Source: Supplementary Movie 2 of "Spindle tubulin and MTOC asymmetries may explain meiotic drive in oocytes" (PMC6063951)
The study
The authors image live mouse oocytes through the first meiotic division to ask how chromosomes and the spindle behave, and whether this could affect which chromosomes stay in the egg. Mouse oocyte spindles have no centrioles; microtubules are nucleated from microtubule organising centres (MTOCs).

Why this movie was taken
It is part of the description of MTOCs during meiosis I. A prophase-arrested (germinal vesicle stage) oocyte was injected with RNA for two markers, released from arrest and filmed by confocal microscopy. Red is Cep192-GFP, an MTOC protein; cyan is H2B-mCherry, chromatin. No drug treatment is mentioned. The strain is probably the C57Bl/6×SJL F1 hybrid used in the study, but this is not stated for the movie. Single panel, 75 frames, no printed clock or scale bar. The general methods give 10 min between timepoints; it is not confirmed that this applies here. The cell outline is not marked.

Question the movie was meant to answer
Where are the MTOCs relative to the chromatin, and do their position, number and signal change during meiosis I?

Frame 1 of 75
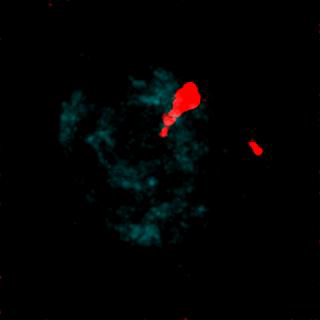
This is a mouse oocyte at or close to prophase arrest, its homologous chromosomes still paired as bivalents inside a large nucleus, the germinal vesicle. The H2B-marked chromatin supports this: it is faint and spread in loose patches over a wide, roughly round territory, not yet condensed into separate bivalents. The dark chromatin-poor area in its upper part is probably the nucleolus.

With no centrioles, the oocyte relies on MTOCs, assemblies of pericentriolar proteins including Cep192, which helps recruit the machinery that nucleates microtubules. Here most Cep192 sits in one large body at the edge of the chromatin, tapering into two smaller lobes that reach over it. A much smaller body lies well outside the visible chromatin. It may be in the cytoplasm, or on a stretch of nuclear surface where no chromatin is detected, and further MTOCs may lie outside the imaged volume.

In other work, large perinuclear MTOCs loosen, are stretched along the nuclear envelope by dynein and then fragment around nuclear envelope breakdown, and the pieces later sort to the two spindle poles (PMC4501430). The lobed shape could be an early step of that stretching, or several MTOCs lying together. The envelope is unlabelled, so the lobes could be on its surface. The Cep192 signal looks saturated, so shape and number will be more reliable than brightness. The movie asks how this lopsided starting supply is distributed around the chromosomes as meiosis I proceeds.

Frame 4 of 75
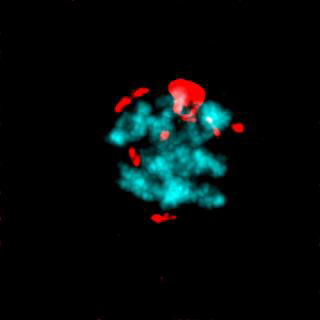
The oocyte has left prophase arrest and is condensing its chromosomes. H2B-marked chromatin goes from faint patches to bright, thick clumps and draws into a smaller territory, probably around germinal vesicle breakdown. In other work, Cdk1 activation drives both condensation and breakdown, but the envelope is unlabelled here.

Cep192 now marks about eight small MTOCs around or over the chromatin, besides the large one. Several are elongated along the chromatin's outer boundary, which fits dynein stretching them on the nuclear surface. They did not clearly break off the large MTOC: scattered bodies, even on the opposite side, appeared in one step while chromatin was still faint. Some were therefore probably present from the start but outside the imaged volume.

The large MTOC stays dominant, but its chromatin-facing side is now ragged and notched, possibly the start of loosening. Microtubule-nucleating capacity therefore surrounds the chromosomes but remains lopsided, with no two-pole arrangement yet.

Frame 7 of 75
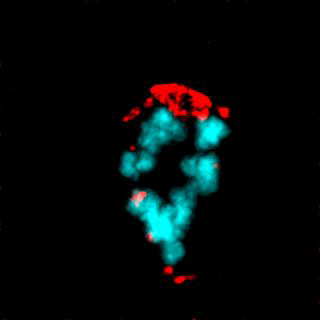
The chromosomes are being pushed outward from a shared centre, probably by microtubules growing among them after nuclear envelope breakdown. The H2B-marked mass condenses further into separate clumps, and a gap opens inside it, narrow at first and then wide, leaving an elongated ring. In other work, mouse bivalents first lie on the surface of a ball-like early spindle and then move along it to form a belt around the future equator (PMC12457643). Microtubules are unlabelled, so this remains an inference; a nucleolar remnant seems less likely because the gap is new and widening.

The large MTOC is loosening, as suspected earlier: it flattens into a broad cap riddled with holes, though it has not dispersed. Neighbouring elongated MTOCs briefly join it as a tail, then appear separate again, so merging is unproven. A few small MTOCs sit beyond the opposite end of the chromatin, now farther from the cap, while others stay along its sides. The chromatin lengthens along that same axis, hinting at early spindle polarity, but Cep192 remains very unequal between the two ends.

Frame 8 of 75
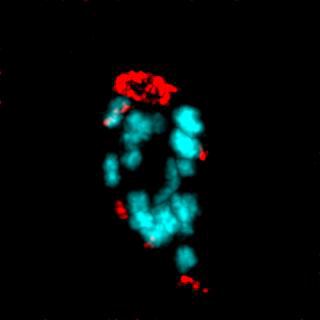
The chromosomes are resolving into separate bivalents while still being held outward around a shared interior. H2B now marks several distinct rods and paired lobes where there were fused clumps, and the central gap persists as the chromatin lengthens a little. One body lies apart at the far end, beside the small MTOCs. This fits continued condensation plus pushing by microtubules inside, probably a growing microtubule ball with chromosomes on its surface. An equatorial belt would lie across the cap-to-far-end axis, whereas these chromosomes are strung along it, so a belt has not formed.

The large MTOC keeps loosening, its Cep192 now an open, ragged ring around a sparse interior, but it stays one body, now largely clear of the chromatin. A compact MTOC beside it is no longer distinct; it may have joined the cap or moved along the chromatin. Other small MTOCs remain at the chromosomes' outer sides, and three form a short chain at the far end. Cep192 is therefore still lopsided, without two balanced poles.

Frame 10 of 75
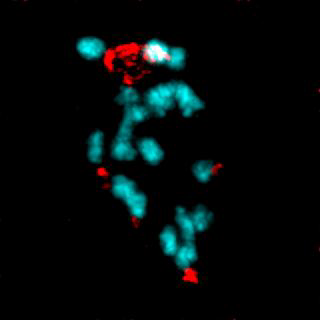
The bivalents are dispersing over a larger, longer volume while the MTOCs at its two ends change in opposite ways. H2B now marks more separate bodies around a wide, open interior, consistent with continued outward pushing by a growing microtubule ball. Two groups of chromatin have moved out along both flanks of the large MTOC, one partly overlapping it in this view, so its clearance from the chromosomes did not last. Pushing could carry them there, but motor-driven transport along microtubules toward the MTOC, for example by dynein, is also possible.

The large MTOC keeps loosening: its Cep192 ring becomes a broken arc with strands and a lobe trailing toward the chromosomes, probably early fragmentation. At the far end, the three-body chain gathers into one compact MTOC beside the outermost chromosomes, suggesting clustering at a future pole. Small MTOCs remain along the sides, one staying beside a lone chromosome. The poles are still unequal, and no metaphase alignment is visible.

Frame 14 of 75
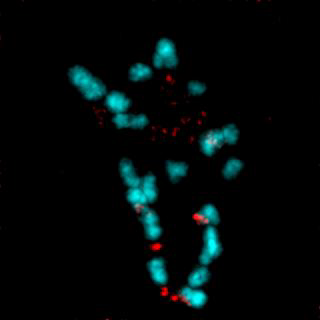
The large MTOC has now fragmented, and the chromosomes around it have spread apart. Its Cep192 holds as a porous cap for one more frame, then abruptly splits into several clusters among the surrounding bivalents. These thin into more than a dozen specks, mostly inside a wide ring of chromosomes. In other work, the kinesin-5 motor KIF11 drives this step by pushing pieces apart along microtubules. Microtubules growing among the fragments probably also push the bivalents outward. Much less Cep192 is now visible here, through release into the cytoplasm, pieces too small to detect, or pieces outside the imaged volume.

The smaller MTOCs along the sides and at the far end stay compact, so the imbalance has reversed: the brightest bodies are now away from the old cap. The far-end MTOC opens into a short chain again, so the earlier clustering was not a settled pole. The bivalents there line a narrow loop, without metaphase alignment.

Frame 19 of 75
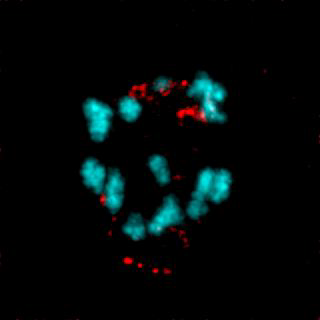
The oocyte is moving from a scattered chromosome array toward a rounder, more two-ended spindle. The bivalents draw inward from both ends over several frames, turning the long, narrow loop into a shorter, broader ring; some of the shortening could be rotation of the spindle in this view. At the far end, the chromosomes retreat further than the MTOCs, leaving a row of four Cep192 bodies beyond them, as expected at a broad, forming pole. Chromokinesins pushing along microtubules probably help drive that retreat.

On the old cap side, the specks cluster repeatedly and loosely, then gather into bright groups among the upper bivalents, while the interior is left almost free of Cep192. Outward sorting by KIF11 and clustering by motors such as dynein or HSET could explain this. The recovered signal suggests the fragments were partly undetected at frame 14, and the reversed imbalance was temporary. MTOCs also remain along the sides, and the bivalents have not formed a metaphase plate.

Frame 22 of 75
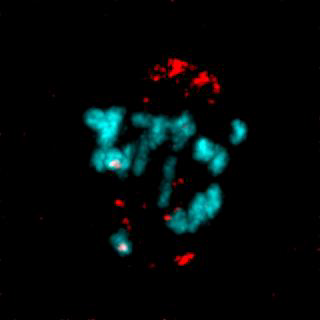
The spindle is becoming clearly bipolar on the old cap side, where the MTOCs and chromosomes have separated. The Cep192 clusters first move to the outer edge of the upper bivalents, then clear them all, and finally gather into two main clumps with satellites, leaving a nearly chromosome-free gap. MTOCs shift outward while bivalents shift inward, as expected if KIF11 sorts MTOCs poleward, dynein or HSET clusters them, and chromokinesins push chromosomes away from the pole.

Bivalents now also occupy the former open interior, several as thin rods along the pole-to-pole axis. This could be early stretching by opposing kinetochore forces, though turning in view could contribute.

The far pole lags: its row of MTOCs is replaced by one main body plus scattered ones, and a lone bivalent lies among them with Cep192 overlapping it, so the retreat noted at frame 19 was incomplete or partly a viewing effect. MTOCs persist along one side, and there is still no metaphase plate.

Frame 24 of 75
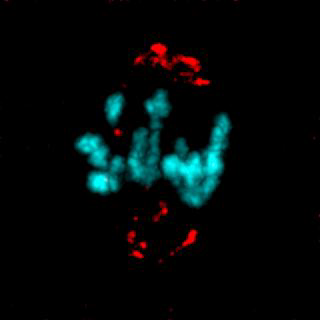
The spindle now has two recognisable poles, and the bivalents are congressing toward the region between them. The far-end straggler moves inward, still overlapping an MTOC at first, then can no longer be told apart from the other chromosomes, leaving only Cep192 bodies at that end. Chromokinesins and kinetochore-based motors such as CENP-E could drive this. Most bivalents now form a rough band across the spindle, but several still reach toward the old cap pole, so this is late congression, not metaphase. More are rods along the spindle axis, strengthening the idea of stretching by opposing kinetochore forces.

The last central MTOCs are being sorted as well: the small ones between the chromosomes disappear from there as a short chain appears just beyond the band, while one on the side seems to move toward the old cap pole. The old cap's clumps join into a ragged arc. The far pole has caught up in position but remains split into groups with less visible Cep192, so the poles are still unequal.

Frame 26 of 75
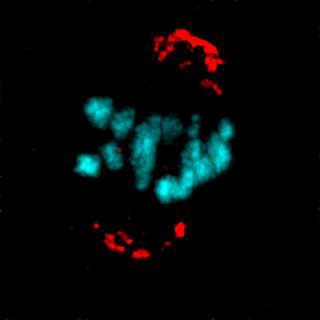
The spindle lengthens as its poles move apart, and the central bivalent that reached furthest toward the old cap pole joins the others, bringing congression closer to metaphase. Pole spacing grows by about a tenth in two frames, as expected if KIF11 slides antiparallel microtubules. The bivalent first appears stretched into a long rod with a broad head, then the head retreats into the chromosome band within one frame. This fits opposing kinetochore forces and chromokinesin pushing, although separate bivalents overlapping in view could mimic the rod. Alignment is still incomplete: bivalents at both edges of the band stay nearer the old cap, and the band remains deep and uneven.

Both poles are consolidating into broad, curved arrays. The old cap's Cep192 fuses into a more continuous arc farther from the chromosomes, while the short chain beyond the band breaks up and probably joins the far-pole groups. Outward KIF11-driven sorting plus dynein or HSET clustering could explain both. The pole-to-pole axis also tilts, so some apparent shifts may be spindle rotation.

The side MTOC did not continue toward the old cap, as suggested at frame 24: it drifts inward and dims beside a bivalent, so its fate is open.

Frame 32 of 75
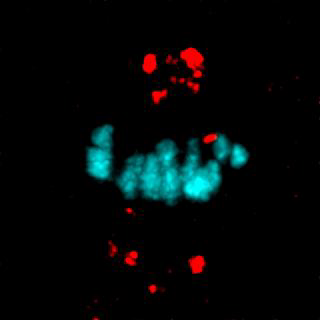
The spindle is nearing metaphase: the bivalents draw into a flatter band, although alignment is incomplete. H2B-marked central bivalents form a shallower row with rods along the pole-to-pole axis, while those at both edges sit closer to the old cap pole. Balanced kinetochore pulling and chromokinesin pushing probably drive the tightening, though rotation in view could contribute. The two MTOC arrays stay about as far apart, so there is no sign of anaphase.

The old cap's Cep192 arc did not keep consolidating: it narrows, then resolves into two large clumps with smaller MTOCs on their chromosome-facing side. Local clustering, probably by dynein or HSET, could explain this. The far pole stays wide and patchy.

MTOC sorting is still reversible. One small MTOC leaves the cap's trailing edge and approaches a bivalent at the band's edge, perhaps carried by plus-end-directed motors or a kinetochore fibre. The earlier side MTOC may have crossed toward the far pole, where faint specks appear, but its identity is uncertain.

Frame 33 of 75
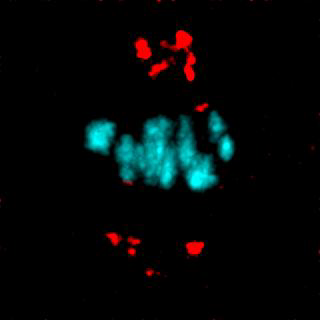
The spindle is holding its length while its MTOCs and bivalents keep adjusting, as expected of a dynamic prometaphase spindle. Both poles and the chromosomes shift together toward the old cap side, so the shift itself could be spindle movement or drift of the oocyte.

Relative to the poles, the small MTOC beside the edge bivalent reverses and moves back toward the old cap, so its approach at frame 32 was a brief excursion. The cap's scattered specks also draw together into short bars nearer its two main clumps, consistent with dynein- or HSET-driven clustering. On the other side, a faint MTOC now touches the end of a bivalent, perhaps held there by a kinetochore fibre or only overlapping in view.

The bivalents do not flatten further. Several central ones form long rods along the spindle axis, fitting opposing kinetochore tension, while one edge bivalent looks shorter, probably because it turned. Alignment remains incomplete, without anaphase.

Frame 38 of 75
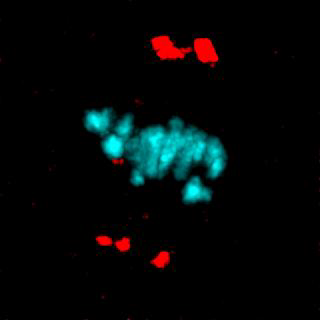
The spindle is focusing its poles and lengthening slightly, by about 7% in pole spacing, so it matures without starting anaphase. At the old cap, Cep192 gathers stepwise: the small MTOC beside the edge bivalent disappears as the trailing chain lengthens toward it, so it probably joined. The chain then draws back and the satellites merge, leaving two compact bodies with a thin bridge. Far-pole MTOCs likewise coalesce from a patchy arc into three main bodies. Dynein or HSET clustering probably drives both.

The pole axis and the chromosome band tilt together, which fits rotation of the whole spindle. The central bivalents pack into a shallower, more continuous row, but alignment errors occur toward both poles. A group at one edge stays toward the old cap. Below it, a small chromatin body stands off the band toward the far pole for four frames, then comes back against it, just as a larger bivalent near the other edge separates toward the far pole. Balanced kinetochore forces are therefore not yet established for every bivalent, or rotation exposes tilted ones.

A faint MTOC lingers among the edge bivalents, perhaps held by kinetochore fibres, so sorting remains incomplete.

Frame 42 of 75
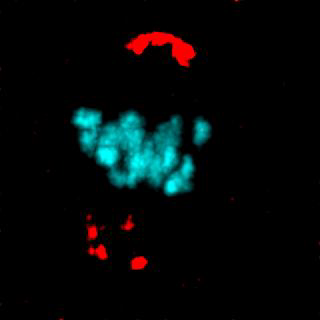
The spindle briefly comes close to metaphase, then loses alignment, so its attachments are probably still being adjusted. The bivalent that had strayed toward the far pole rejoins within one frame, and the others form a tidy row of rods along the spindle axis. The row then bows and deepens: several bivalents extend toward the old cap, and a chromatin body at one edge moves apart on that side. Unequal kinetochore pulling, perhaps with Aurora kinase-driven release of faulty attachments, could cause this, though a plate turning in view would look similar. Pole spacing barely changes and no two chromosome sets separate, so this is not anaphase.

The poles behave differently. The old cap's Cep192 bodies join into one continuous arc, as clustering would produce. The far pole's three bodies split, and one piece shifts toward the chromosomes, so the coalescence noted at frame 38 was temporary. The faint MTOC leaves the edge bivalents; a speck then appears between them and the far pole, possibly the same MTOC being sorted poleward.

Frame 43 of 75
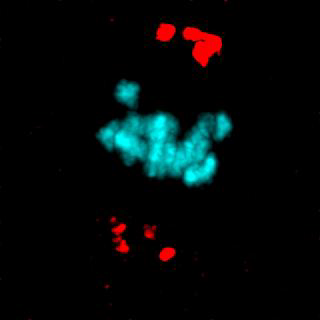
The spindle is losing alignment further: one bivalent has been pulled out of the band toward the old cap pole. The chromatin that capped one edge of the band at frame 42 is now a compact lone body, about a third of the way to that pole, with a tapered end pointing back at the other chromosomes. It moves well beyond the sideways shift shared by the whole spindle, so drift alone cannot explain it. Both kinetochore pairs may have attached to the same pole, or the link to the far pole may have been released during error correction; which applies cannot be told without kinetochore or microtubule labels. Rotation is less likely, because the far-pole MTOCs keep nearly the same pattern.

The body apart at the other edge now lies against the band, still on the old cap side. Pole spacing is unchanged, so this is not anaphase.

The old cap's continuous arc breaks again: one MTOC separates while the rest contract into a larger clump, so clustering there remains reversible.

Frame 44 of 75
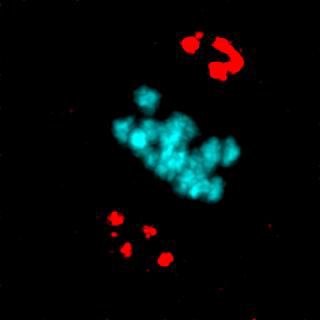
The spindle swings while keeping its length and its alignment error. The old cap MTOCs move sideways while the far pole barely shifts, so this is rotation rather than drift. In other work, cytoplasmic actin moves the oocyte spindle; whether it acts here is unknown. The chromosome band tilts further than the pole axis, so the plate may also be turning in depth or its two sides may be pulled unequally. One bivalent near the stray goes from elongated to compact and bright, as if now seen end-on.

The stray bivalent travels with the spindle, neither rejoining nor moving further poleward, its tapered tip still facing the band. It is therefore probably held by microtubules rather than floating free. At the opposite edge, two bivalents stand as parallel rods slightly nearer the band, so alignment there may be recovering.

The old cap clump unfolds into a hook, so its apparent contraction at frame 43 was at least partly a viewing effect. The far pole's chain gathers into two bodies and a speck.

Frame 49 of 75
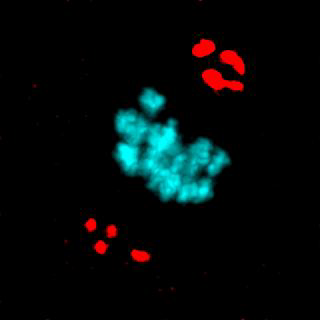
The spindle holds its length and stays in prometaphase with a persistent alignment error, instead of starting anaphase. The stray bivalent remains about two-thirds of the way from the far pole to the old cap, with its narrower side toward the band. A rotated three-dimensional view in the same paper, apparently of this oocyte near this time, shows the stray clear of the band from its sides as well, so it is truly off the plate. Such a steady position suggests balanced forces, probably poleward kinetochore pulling against chromokinesin pushing, though its attachments cannot be seen. In other work, the oocyte checkpoint responds weakly to a few misaligned bivalents (PMC3898714), so whether this one delays anaphase is unclear.

The other bivalents spread into a deeper, gapped band for about three frames, then return to their earlier depth. The compact one opens into a larger body and shifts toward the far pole, by turning or by kinetochore pulling. The opposite edge stays on the old-cap side, so the recovery suggested at frame 44 did not continue. Tilting continues, now with the far pole swinging, so some broadening may be the plate seen obliquely.

The old cap's hook breaks, touches again, then separates, leaving three bodies around an open centre. Far-pole MTOCs consolidate into four compact bodies, three close together. In other work, MTOCs commonly form an open ring around each meiosis I pole (PMC5797964), so these shapes may be one ring turning in view.

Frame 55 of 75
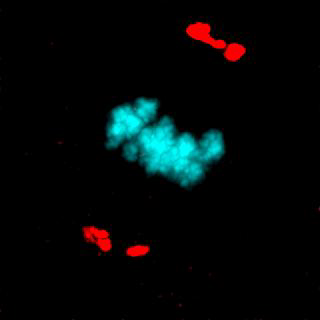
The stray bivalent finally congresses, so the oocyte corrects its most obvious alignment error and comes closer to metaphase. The bivalent stays separate at first, a faint H2B-marked tail then points toward the band, and it joins the edge within one frame. That sudden return after long stasis fits gaining an attachment to the far pole, perhaps with CENP-E or chromokinesin help. It does not settle at the middle: both edges of the band still bow toward the old cap.

The old cap's MTOCs join into a ring, open into a hook and end as a short chain across the spindle axis. The poles move about a tenth farther apart, and the band becomes shallower. KIF11-driven elongation with clustering could explain this, but a tilted spindle turning side-on would also flatten the ring and plate. Three far-pole MTOCs draw together while the fourth stays separate. No chromosome sets part, so this is not anaphase.

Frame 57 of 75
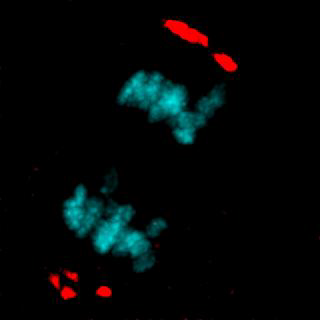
The oocyte has entered anaphase I: the bivalents have split, and homologous chromosomes are travelling to opposite poles. At frame 56 the H2B-marked band is still whole; one frame later two sets lie far apart, so separation begins abruptly. In other work, APC/C activation frees separase to cleave cohesin along the chromosome arms, while sister centromeres stay protected. Each set moves closer to its Cep192-marked pole, and the poles also spread by about a fifth, indicating both poleward chromosome movement and spindle elongation.

One band edge still bowed toward the old cap just before the split, so perfect alignment was not required, as known for the oocyte's permissive checkpoint. At that edge, one chromatin arm now leads toward the old cap, while a body trails the far set, possibly its partner. A fainter laggard trails that set elsewhere.

The far-pole MTOC cluster loosens into three bodies beside the fourth, and the old cap's MTOCs elongate across the spindle axis. Clean separation and the polar body side remain unresolved.

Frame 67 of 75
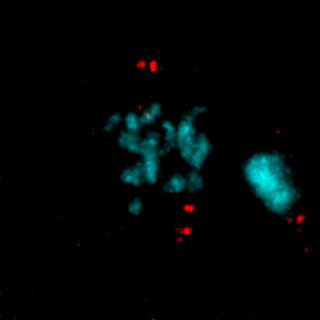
The oocyte has finished separating its homologues and is now building a meiosis II spindle. The two sets first compact far apart with no chromatin between them, so the laggards seen at frame 57 caught up. Cep192 bodies come to lie against each set's outer face, as expected when chromosomes reach the poles. The division axis also swings, so the retained set is probably the former far-pole set, with the old-cap set going to the polar body.

The sets then take different paths. One loosens into separate chromosomes, probably dyads, perhaps pushed apart by renewed microtubule growth as Cdk1 activity rises. Its MTOCs move from the chromatin to two opposite ends, and outlying chromosomes come to lie between them, giving early bipolarity without a metaphase plate. The other, after leaving the field, returns as a compact mass with only small Cep192 bodies, consistent with a polar body, though no membrane is marked.

Far less Cep192 is visible than before anaphase. On the retained set it falls to about a third within five frames while that set's H2B signal hardly changes, so imaging depth alone is unlikely; MTOCs may be releasing Cep192 as Cdk1 activity drops, with bleaching of this marker a remaining possibility.

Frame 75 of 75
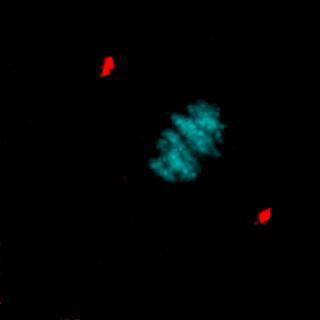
The oocyte has built a bipolar meiosis II spindle and looks close to metaphase II. Its loose chromosomes, probably dyads, gather into a band by frame 68. One or two outlying bodies remain until about frame 70, then are no longer separate. The band ends up crossing the spindle midway between the poles, with H2B-marked rods lying along the pole axis, as expected when sister kinetochores are pulled in opposite directions.

The spindle swings and its poles spread by about a third, mostly by frame 70, then hold their spacing. KIF11 sliding probably drives this, with dynein or HSET clustering each pole's MTOCs. Cep192 ends as one compact, similar-sized body per pole, unlike meiosis I's many shifting, unequal MTOCs, and total signal remains low.

The presumed polar body chromatin flares toward its small MTOCs without forming a spindle, and moves away from the retained set until it leaves view. In other work, mouse eggs arrest here until fertilisation; the movie ends too soon to show arrest.

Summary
Without centrioles, this oocyte builds its spindle by breaking up and sorting MTOCs while microtubules and motors move the chromosomes. Microtubules, motors and the cell cortex are unlabelled, so their roles are inferred. At 10 min per frame (unconfirmed, but it gives a meiosis I within the 8–12 h known for mouse, PMC5797964), chromatin condenses by frame 4 (about 0.5 h), probably near germinal vesicle breakdown. The large perinuclear MTOC loosens and fragments by frame 14 (2.2 h) as bivalents spread outward. Cep192 bodies then sort to two ends, giving recognisable poles by frame 24 (3.8 h), and the poles move apart by about a fifth by frame 28. A long prometaphase follows, in which bivalents align imperfectly and one stands apart toward the old cap pole from frame 43 to 52 (7–8.5 h), joining the band at frame 53. Homologues separate at frame 57 (9.3 h). One set, presumably kept by the egg, forms a bipolar meiosis II spindle with a chromosome band midway by frame 75 (12.3 h). The other stays compact at first, later flares without forming a spindle, and is probably in the polar body.

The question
The movie answers this partly: clearly for position, less so for number and signal. MTOCs begin as one dominant body at the chromatin's edge, with smaller ones around it (frames 1–4). They break into more than a dozen specks among the bivalents (frame 14), then move beyond the chromosomes to two poles (frames 19–24). A few linger near bivalents (frame 32). Number rises, then falls irregularly as pole bodies repeatedly join and split (frames 32–55), although a ring of MTOCs turning in view could mimic some of this. Visible Cep192 drops at fragmentation, recovers at the poles, and stays about twice as great at the old cap pole through most of prometaphase (frames 24–53). It falls again within a few frames of anaphase (frames 57–62). Saturation, spindle rotation and possible loss from the imaged volume prevent reliable counts or intensities.

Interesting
First, the poles stay unequal, and the longest-lasting misaligned bivalents lean toward the Cep192-rich old cap (frames 32, 43–55). A few briefly lie on the far-pole side (frames 34–38), and the chromosomes as a whole stay about midway. Unequal nucleation or kinetochore pulling could affect single bivalents rather than the whole plate, but one cell cannot show cause. Test it by measuring unsaturated Cep192, microtubules and kinetochores in many oocytes, then ablating MTOCs at one pole.

Second, anaphase is visible about four frames after the stray bivalent rejoins, although the band is still bowed. Its attachment may have satisfied the spindle checkpoint; coincidence is equally possible, since this checkpoint responds weakly to a few misaligned bivalents (PMC3898714). Test it by imaging Mad2 at kinetochores with a securin reporter, with and without the Mps1 inhibitor reversine.

Third, the meiosis II spindle has one compact, similar-sized MTOC per pole and little Cep192 (frame 75). A smaller inherited supply may be easier to balance. The loss begins just after anaphase while the H2B signal of the same chromosomes holds, so depth alone is unlikely, but bleaching of the Cep192 marker is not excluded. I am confident of the shape, not the amount. Test it with calibrated volumetric imaging of endogenous Cep192.

